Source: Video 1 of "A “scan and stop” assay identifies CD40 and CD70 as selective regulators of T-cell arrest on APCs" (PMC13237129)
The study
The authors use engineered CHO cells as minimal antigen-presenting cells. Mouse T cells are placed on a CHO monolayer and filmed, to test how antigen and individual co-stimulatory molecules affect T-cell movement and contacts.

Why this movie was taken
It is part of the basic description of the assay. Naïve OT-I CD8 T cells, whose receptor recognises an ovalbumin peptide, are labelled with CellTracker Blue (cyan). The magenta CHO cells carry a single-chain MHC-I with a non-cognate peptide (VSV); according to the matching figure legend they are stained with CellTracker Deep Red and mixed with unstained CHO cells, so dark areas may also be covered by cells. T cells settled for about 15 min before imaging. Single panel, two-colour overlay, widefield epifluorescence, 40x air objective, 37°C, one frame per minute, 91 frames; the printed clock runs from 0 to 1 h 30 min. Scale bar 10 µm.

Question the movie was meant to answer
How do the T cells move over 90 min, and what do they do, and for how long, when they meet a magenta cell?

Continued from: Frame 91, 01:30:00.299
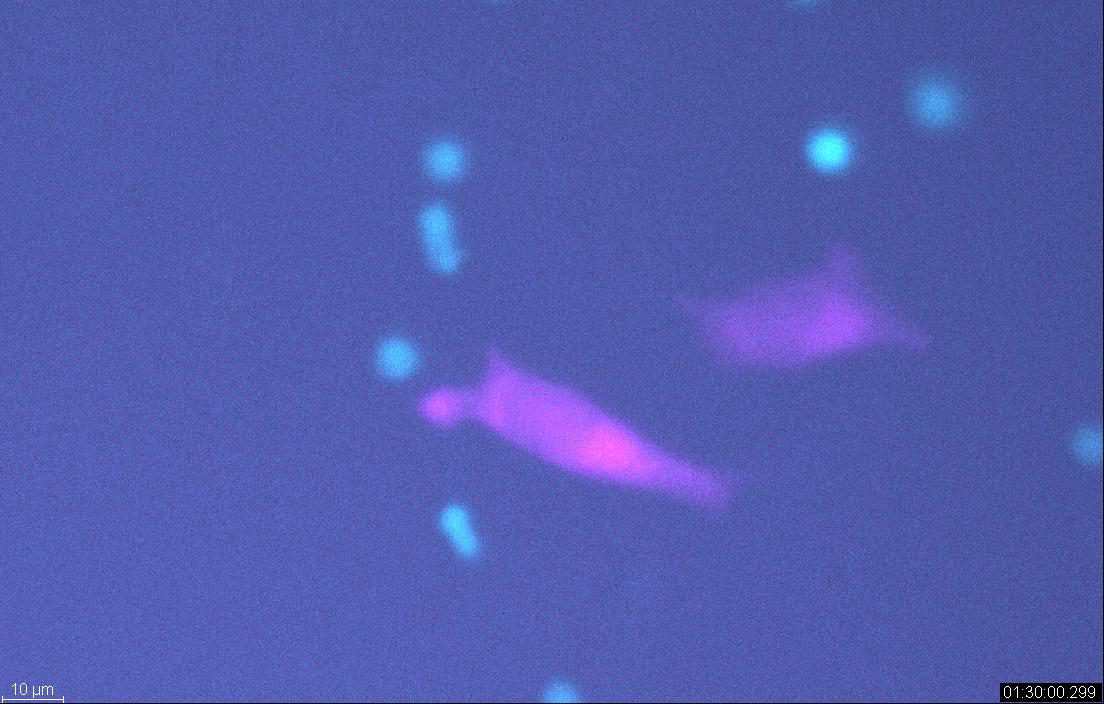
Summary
Naïve OT-I T cells repeatedly form and lose an actin-driven front while myosin probably contracts the rear. A cognate ovalbumin peptide would normally trigger a receptor stop signal, but the labelled CHO cells carry VSV peptide, so weak adhesion or obstruction more likely explains pauses.

Most T cells began round. For the first 18 min free cells, round or polarised, travelled together at about 4–5 µm/min while the CHO cells barely shifted, pointing to flow; the early crawler's 40 µm by 12 min is no exception. Two T cells resisted this drift at the elongated CHO cell: one hovered within 1–3 µm of it from 2 to 10 min, the other touched it from 7–8 to 22 min without flattening, then left. The once-notched cell touched and released the smaller CHO cell around 11–14 min. Short visits followed at about 16–18, 37–41 and 55–58 min. The main crawler lingered near round T cells, then probed the elongated CHO cell's forked end in separate touches from 55 to 66 min before departing. From 67 to 90 min T cells cycled between compact and stretched forms, with no further visible contact with labelled CHO cells.

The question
The movie answers this partly. T cells move intermittently, but shape predicts travel poorly: after 50 min the crawler and two mostly round cells took similar steps of about 3–4 µm each minute, while two other round cells managed only about 1.4 µm. Several mobile cells step together, so flow inflates these values. Naïve T cells in lymph nodes average over 10 µm/min (PMC4865483). At a labelled CHO cell, T cells lodge at its edge, slide or probe it, then release; none is seen settling over its body. Contacts lasted about 2–5 min in most cases, with one of 14–15 min and one 11 min series of brief touches. Minutes 7–23, 16–19, 36–41 and 55–67 show this best. Transient scanning matches other work, in which OT-I cells soon leave non-cognate dendritic cells but stay on cognate ones (PMC8752671). Few encounters, one-minute sampling and unseen unstained CHO cells limit the durations. The paper's cognate movie is not a matched control: it shows CD4 cells on MHC-II, and its clock covers only 10 min. There T cells come to lie over the CHO body and remain there, so position and persistence, more than duration alone, separate the two. Absence of antigen fits the releases but is not proven as their cause here.

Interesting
1. T cells switch polarity on and off, and shape change is often uncoupled from travel (21–34, 39–46 and 75–88 min). From 50 to 90 min the crawler moved continually yet ended about 4 µm from its start. On stromal monolayers, blocking LFA-1 stops T-cell migration but not polarisation (PMC4865483), so weak adhesion that fails to transmit force could explain this; competing fronts are another possibility. I am confident of the switching, not its cause. Imaging F-actin and myosin on surfaces with graded ICAM-1, with beads to measure flow, would test this.

2. The main crawler spends long periods beside round T cells (about 20–50 and 82–90 min), sometimes touching them. This could reflect T cell–T cell adhesion, a shared unstained CHO cell or chance. My confidence is low. Staining every CHO cell, blocking LFA-1 and comparing dwell times with randomised tracks would separate these.

3. The CHO cells keep extending and retracting processes without visible T-cell contact. The elongated one lengthens from about 32 to 51 µm and the smaller from 23 to 29 µm by 90 min. This suggests intrinsic motility, continued spreading or light stress. I am confident of the remodelling, less so of its independence from T cells. Imaging CHO cells alone at several light doses would test it.

